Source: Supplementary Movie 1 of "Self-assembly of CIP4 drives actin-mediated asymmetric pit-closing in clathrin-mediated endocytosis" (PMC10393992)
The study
The authors scan the surface of living Cos7 cells (monkey kidney, fibroblast-like) with high-speed atomic force microscopy (HS-AFM), alongside fluorescence imaging and biochemistry. They test whether the actin machinery and F-BAR domain proteins have a role in the late stage of clathrin-coated pits.

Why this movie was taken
It is part of the basic description of single pits. The caption names only Cos7 cells and mentions no treatment. There is no fluorescent marker: colour is surface height, from dark (low, 40 nm) to pale (high, above 140 nm), as on the colour bar. In these images a clathrin-coated pit is a near-circular invagination, so it looks dark; the paper gives pit diameters of 150-400 nm. One panel, 1.0 × 1.0 µm, seen from above. Images every 2 s, with a printed clock from 0 to 110 s. HS-AFM was done at 28 °C.

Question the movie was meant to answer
How do the pit and the height of the membrane around it change over time?

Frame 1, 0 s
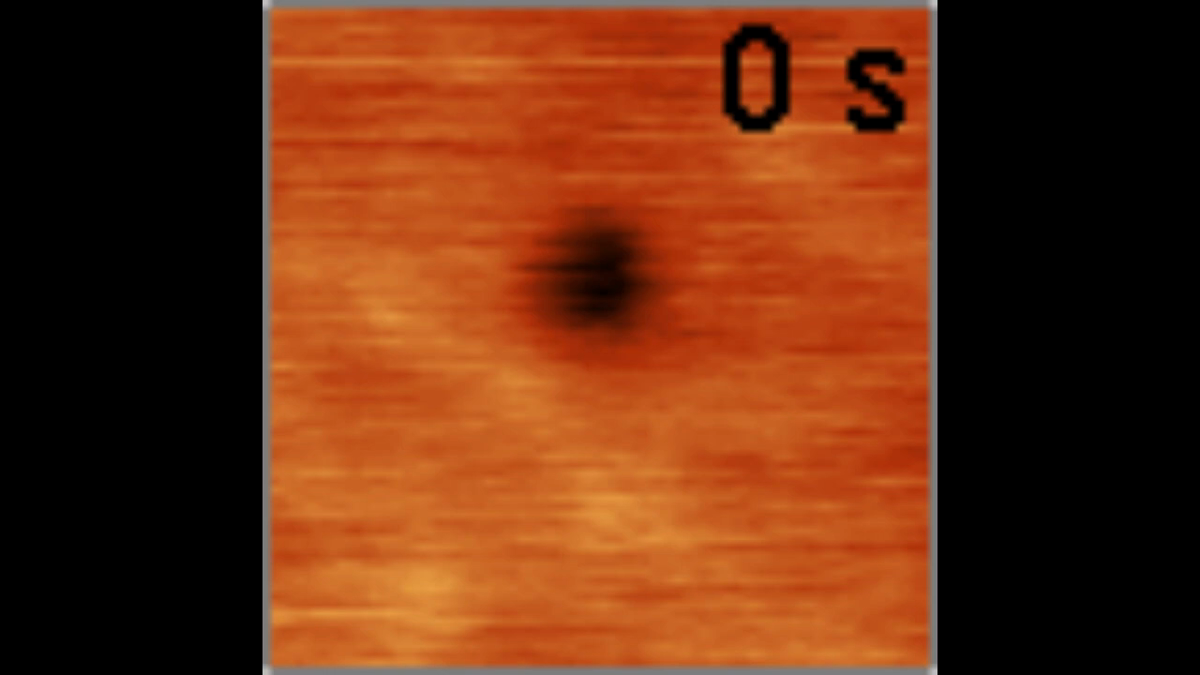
The plasma membrane of this Cos7 cell is drawn inward at one spot, most likely by a clathrin coat that has already assembled on its cytoplasmic side. In clathrin-mediated endocytosis, adaptors such as AP2 gather cargo receptors and recruit clathrin, whose lattice helps curve the membrane. The neck then narrows, and dynamin cuts it to free a vesicle. F-BAR proteins such as CIP4 and FBP17 bind curved membrane and can activate N-WASP and the Arp2/3 complex, which builds branched actin. How that actin helps in the late stage is the study's question. The probe feels only the outer surface, so it reports the pit's mouth and the height of the membrane around it, while coat, actin and F-BAR proteins must be inferred.

The pit is already open when filming starts, so its initiation was missed. Its near-circular mouth is roughly 200 nm across, within the reported range, and its centre lies at the bottom of the height scale, though the tip may not reach the true floor. The surrounding membrane slopes gently into it, and no raised rim or cap stands over the opening. The gentle undulations elsewhere probably reflect the underlying cortex. One frame cannot tell whether the pit is growing, stable or about to close.

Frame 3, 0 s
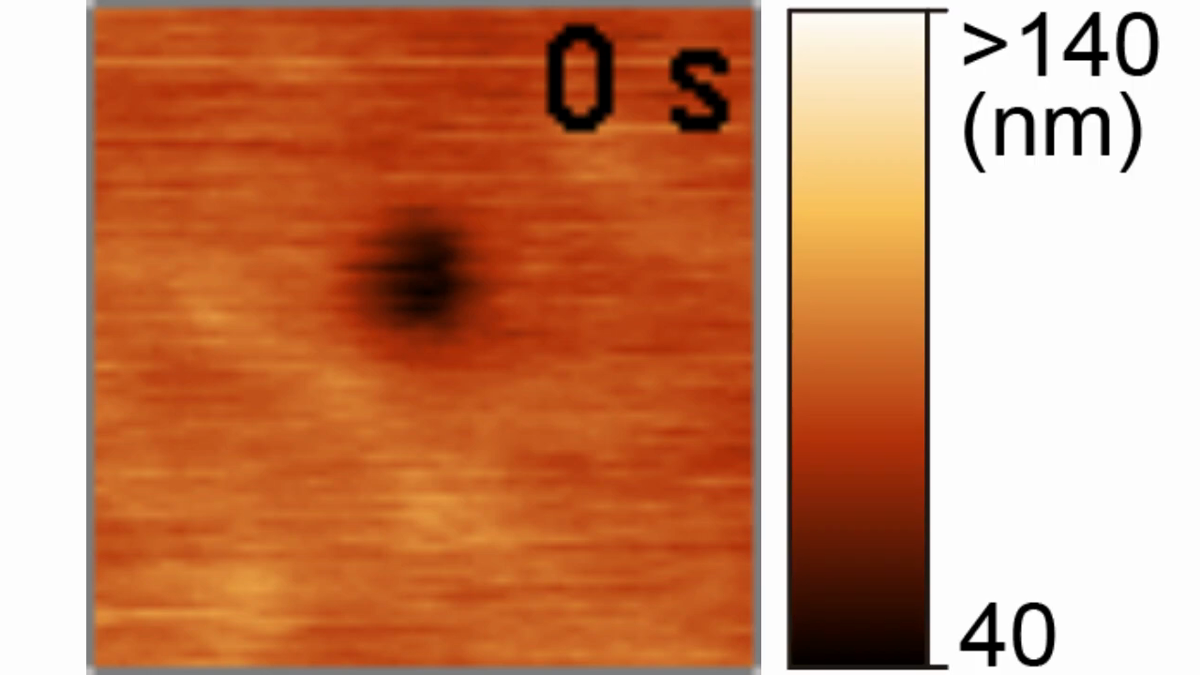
The pit has not had time to change: this is the same scan at clock 0 s, with the membrane identical in every detail, so it says nothing yet about growth or closure. The height scale now lets the starting state be estimated. The plasma membrane around the pit lies at roughly 75-90 nm, with low swells reaching about 95-100 nm, while the pit's centre falls to about 40 nm, so the membrane dips at least 35-50 nm below its surroundings.

That is a minimum depth, because the scale ends at 40 nm and the probe may not reach the floor of the pit. A shallow dome and a deep, nearly finished bud could therefore look alike from outside, and the stage of the coat beneath remains unknown. The useful baseline is an open mouth with no membrane raised beside it, against which any later swelling or narrowing can be judged.

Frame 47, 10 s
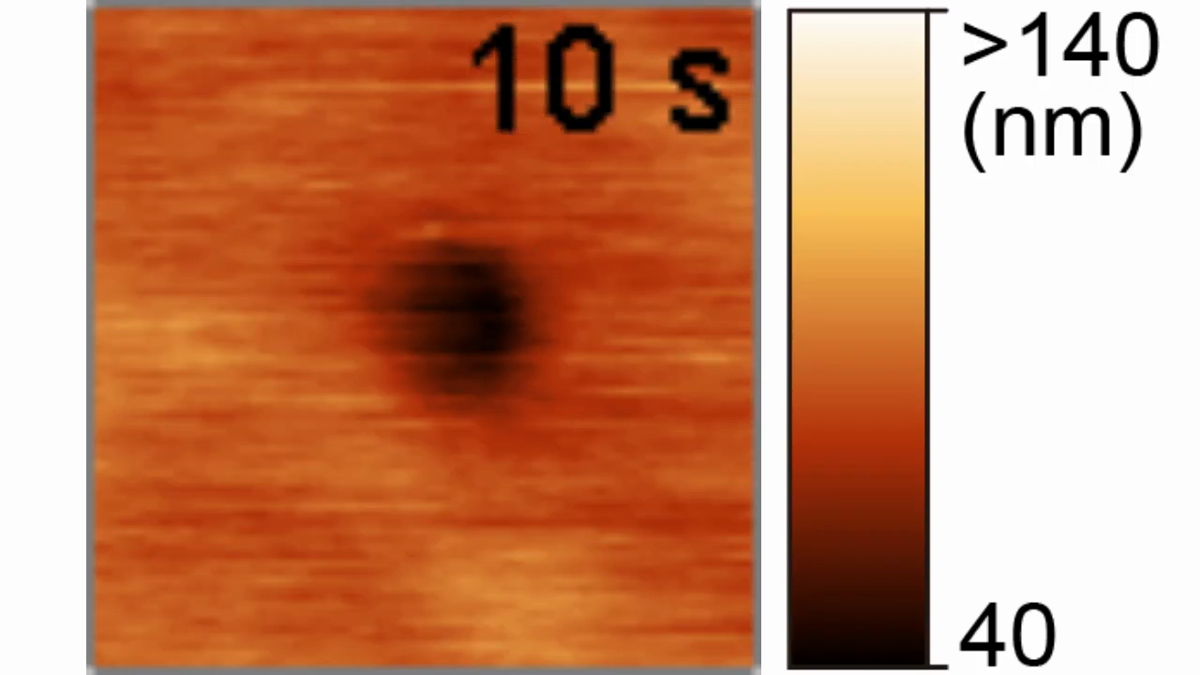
The pit is growing: its mouth widens from roughly 200 to 250 nm in 10 s, while its centre stays at or below the 40 nm limit of the height scale. It holds its size for about the first 4 s, is clearly larger by 6 s and widens a little more by 10 s, so this exceeds scan-to-scan flicker. The likeliest cause is clathrin and adaptors still joining the coat and drawing more membrane into the curved area. Because the change is quick, an already curved coat may instead have sunk deeper, or the neck may have relaxed, giving the probe a wider opening.

The mouth shows no sign of narrowing, and the membrane beside it stays near its starting height, with no lasting swelling. Nothing at the surface yet suggests that actin is pushing the membrane over the pit. The pit's sideways shift is probably mostly sample drift, since the nearby swell moves in the same direction.

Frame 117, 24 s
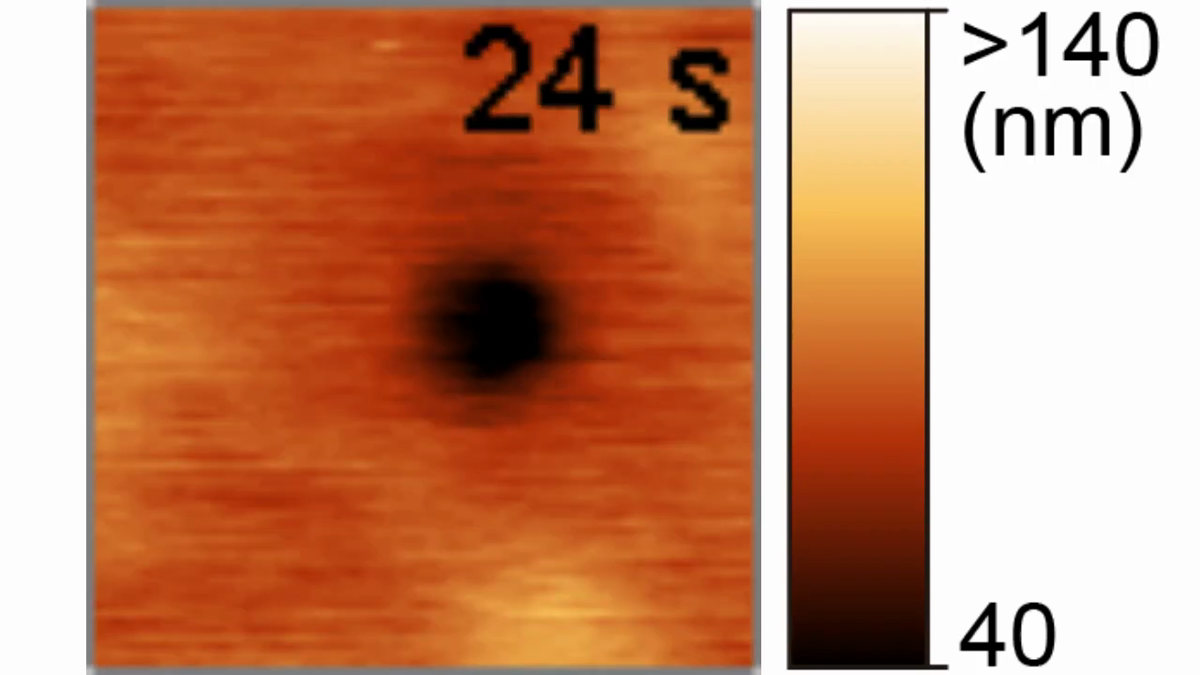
The pit is deepening without widening further. Its mouth stays about 220-250 nm across, but the area at or below the 40 nm floor of the scale grows from a patch of roughly 80 nm to a core about 150 nm wide, with steeper sides. The depth reading wavers until 14 s, when the pit looks shallower again, then stays low from 16 s onward, so the trend outlasts the scan-to-scan flicker.

The clathrin coat is probably curving further and carrying its membrane inward, turning a sloping dip into a steeper-walled bud. A tip that reaches farther into the same opening could contribute, and the true depth lies off the scale. The earlier widening has therefore levelled off, but a neck hidden below the mouth could not be seen.

The membrane at the rim has not risen, so there is still no surface sign of actin pushing here. The low swell about 400 nm away is slightly higher, but too distant to link to this pit.

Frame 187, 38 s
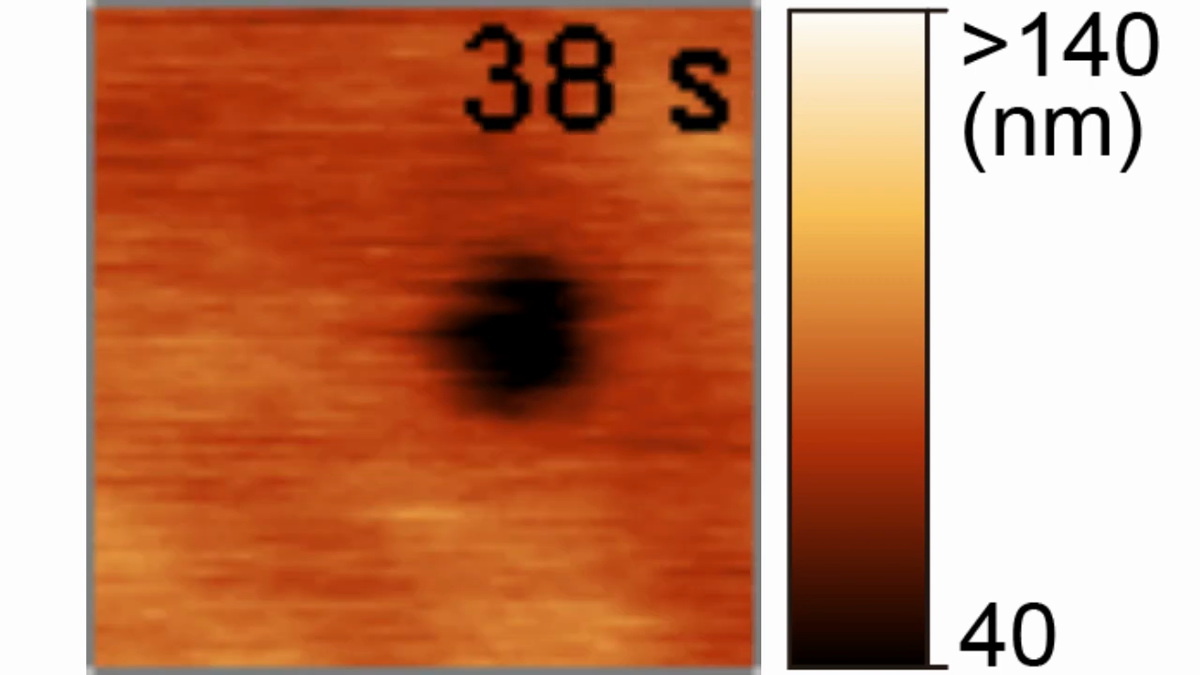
The pit is in a plateau: it stays wide open and deep, with no sign of closing. Its mouth remains about 230-260 nm across, while the core at or below 40 nm goes from roughly 150 to 170-180 nm, a gain barely beyond the scan-to-scan changes in its outline. The earlier deepening has therefore held, and the walls may be steepening slightly.

The clathrin coat beneath is probably still maturing, by adding subunits, rearranging its lattice or loading cargo. Because depth is cut off at 40 nm, the bud could also be lengthening unseen. The ragged edge at 38 s follows the scan lines, so it is more likely unsteady probe contact at a steep wall than membrane closing in.

The rim still has no lasting swelling, so any actin already assembling here is not lifting the surface measurably. The distant swell has flattened and spread while the pit stayed open, which suggests that it reflects separate cortical undulation.

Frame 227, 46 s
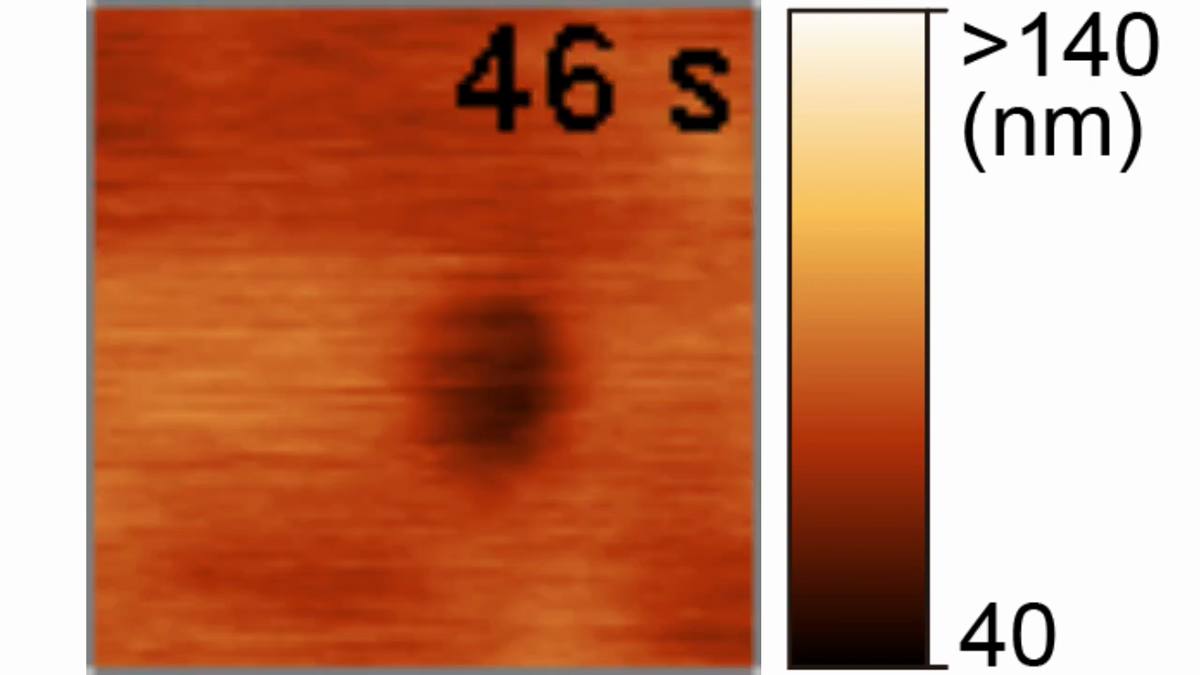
The pit reads abruptly shallower at 46 s, but this one scan does not show that it has started to close. The pit stays wide and deep through 44 s: its mouth is still about 250 nm across, and only its deepest core shrinks slightly. At 46 s that core is gone. The centre reads about 52 nm, a rise of at least 12 nm in 2 s, and a shallow dip of roughly 255 × 170 nm remains.

The rest of the membrane changes in the same scan. Height differences across the field are compressed, the highest points drop from about 102 to 93 nm, and several regions far from the pit read 5-10 nm lower, in bands that follow the scan lines. A probe that is tracking poorly would also fail to follow the steep pit wall, so this is the likeliest explanation. If the neck were constricting, the probe would likewise reach less deep while the coated bud stayed in place below; flattening of the pit is a third possibility. The reading also wavered at 14 s and recovered, so later scans must decide.

The membrane beside the pit is no higher than it was at 44 s, at most about 88-89 nm, so nothing suggests actin-driven swelling here.

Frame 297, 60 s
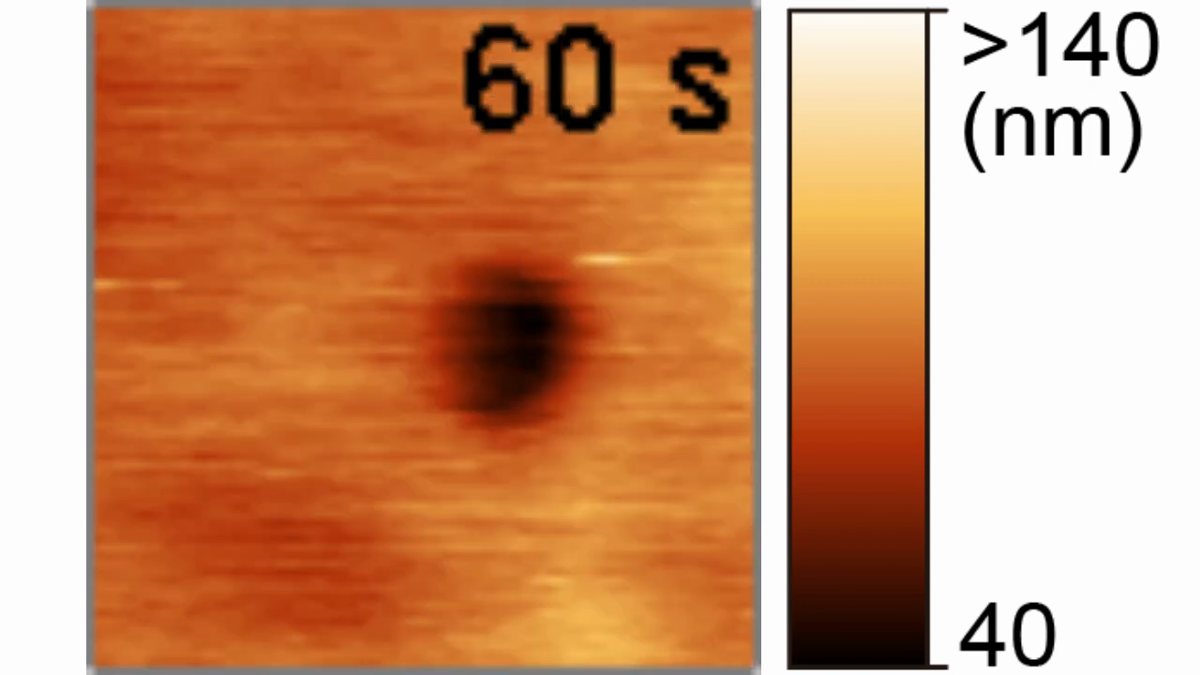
The pit is still open and mature-looking, and the shallowing at 46 s lasted a single scan. By 48 s the centre is back near the 40 nm limit, and it stays close to it through 60 s, with the mouth about 245-265 nm across, as wide as during the plateau. The surrounding membrane recovered in the same scan, so unsteady probe tracking explains 46 s better than neck constriction.

The deepest core, read against the fixed height scale, shrinks from about 165 nm during the plateau to roughly 75-110 nm. The membrane around the pit has meanwhile risen from about 78 to 90 nm, which would lift the whole profile by a similar amount. The pit still lies nearly 50 nm below its surroundings, so the smaller core is probably not a sign that the bud is closing. The core sits to one side with a gentler slope opposite, but the probe's lag on a steep wall could give that asymmetry.

The coat is probably still maturing beneath. The membrane's rise is spread across the field, with the highest part toward its edge. That is not a swelling confined to the rim, so local actin pushing remains unsupported.

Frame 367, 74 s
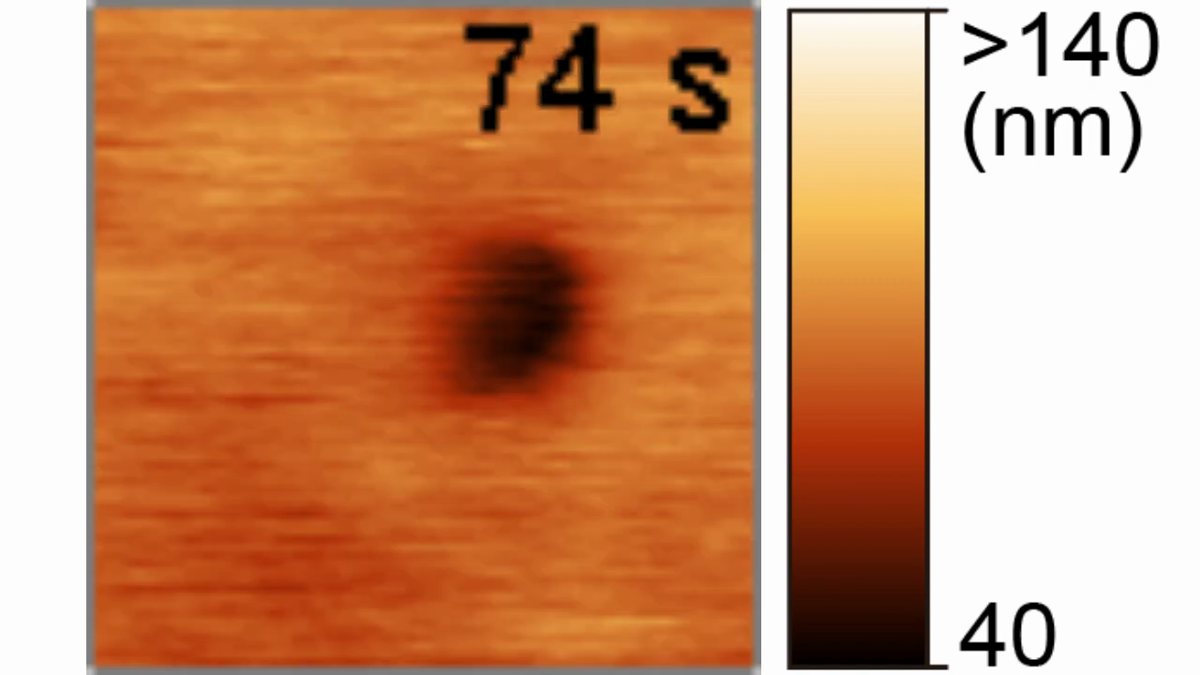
The pit remains in its open, mature-looking phase, with no sustained closure or swelling between 60 and 74 s. Its mouth stays about 240-265 nm across. Its centre keeps reading close to the 40 nm limit through 70 s, then about 43 nm at 72 s and 45 nm at 74 s. This is a small change, but it is steadier than the earlier flicker, and the surrounding membrane has risen only about 3-4 nm since 66 s. A neck starting to hinder the probe could do this, as could slightly poorer tracking; two scans are too few to tell.

The coat has now held the membrane in this form for about 50 s since the pit deepened, so the surface-visible bending is largely complete. In earlier work on the same cell type, clathrin and aperture also reach a stable phase of very variable length before closing (PMC5953504). Cargo loading, lattice rearrangement or neck assembly could continue underneath without changing the mouth.

The deepest part stays on the same side in every scan. A tilted bud would do this, but so would probe lag, because the gentler slope lies along the scan lines; it is not evidence of one-sided closure.

The higher membrane toward the field's edge subsides while the pit stays open, which supports a separate, broad height change rather than actin pushing at this pit.

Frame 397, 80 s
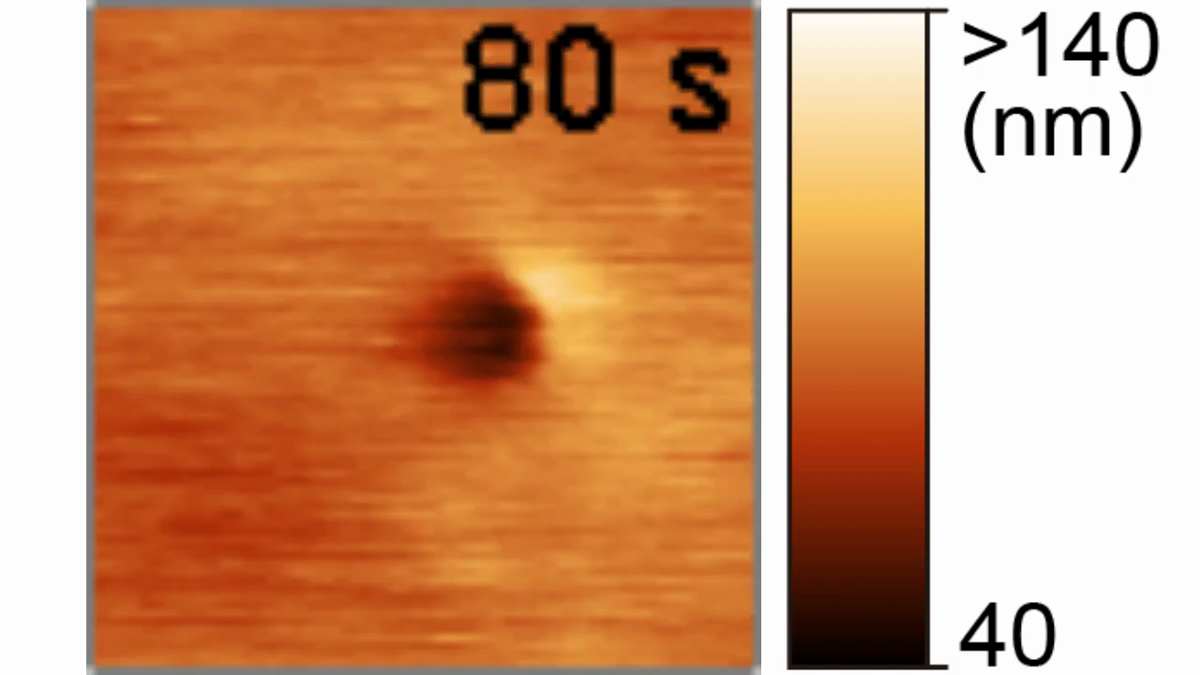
The pit is entering its closing phase, and the membrane beside it rises clearly on one side for the first time. Its mouth is still about 240 nm across at 76 s, then narrows to about 215 nm at 78 s and 185 nm at 80 s. The clear swelling appears between 78 and 80 s: membrane at one edge reaches about 120 nm, 25-30 nm above its surroundings, and encroaches on the opening. That side already reads a few nanometres higher at 78 s, close to the noise, and the remaining opening shifts away from it, so the narrowing itself may be the swelling edge advancing. Probe overshoot is an unlikely cause, because the peak sits off the lines crossing the deepest part, and earlier, deeper scans showed none.

Branched actin is probably assembling asymmetrically under this edge and pushing membrane outward and over the mouth. In human stem cells, N-WASP and Arp2/3 gather on one side of the coat and neck late in endocytosis (PMC9217951). F-BAR proteins on the curved neck could recruit them here, but none of these proteins is visible. Released membrane tension or a chance cortical protrusion remain possible.

The centre has risen to about 52 nm but still lies some 40 nm below its surroundings, so the opening is not sealed, and no scission can be inferred.

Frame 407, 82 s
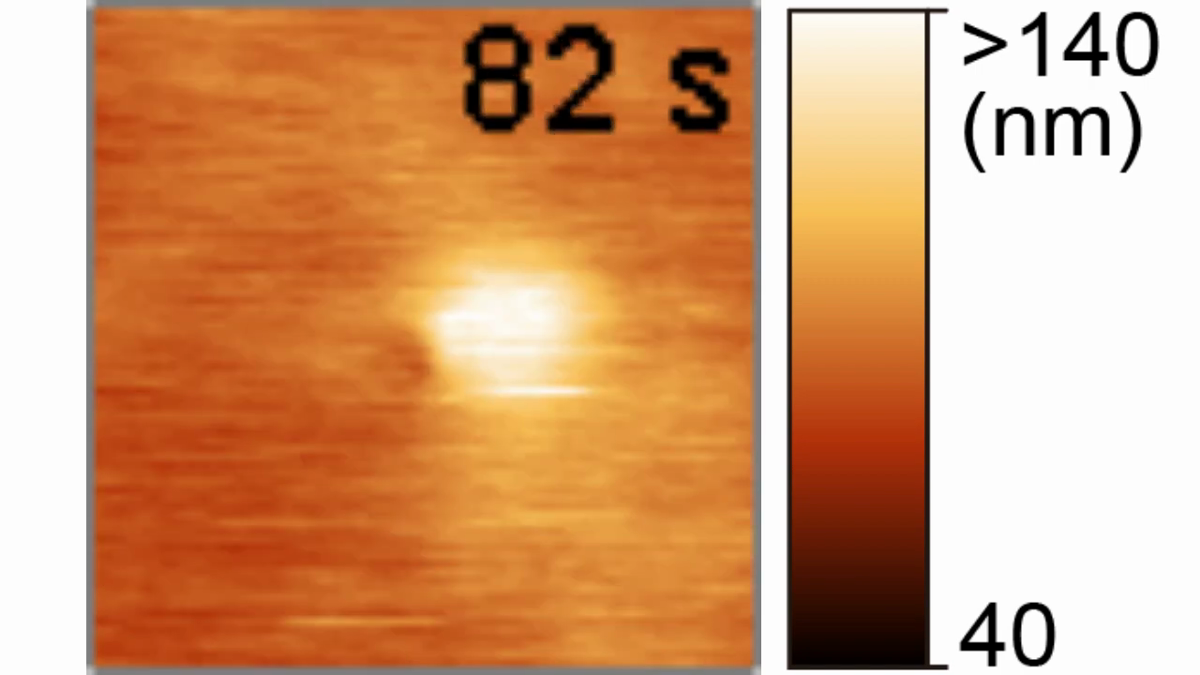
The plasma membrane now swells over the pit and covers almost its whole mouth within one 2 s scan. The swelling that began on one edge spreads across the opening to a cap about 200-250 nm wide, excluding its sloping skirt. Where the pit's centre read about 52 nm, the surface now reaches 135-140 nm, the top of the scale: a rise of at least 80 nm, to about 45-50 nm above the surroundings. Only a shallow dip remains at the edge opposite the first swelling, so coverage is one-sided. The rest of the membrane barely changes, which argues against a tracking failure.

A pit that simply flattened would stop near the surrounding level, so something is probably pushing outward. Branched actin beside the neck fits the speed and asymmetry, and could help squeeze the neck shut. In earlier HS-AFM of Cos7 cells, a similar swelling beside the pit capped about half of pits, and inhibiting Arp2/3 cut that from 56% to 3% (PMC5953504). Local release of membrane tension or a chance protrusion is less likely, since the swelling started at the rim. Coverage does not prove scission: the coated bud may still be attached beneath.

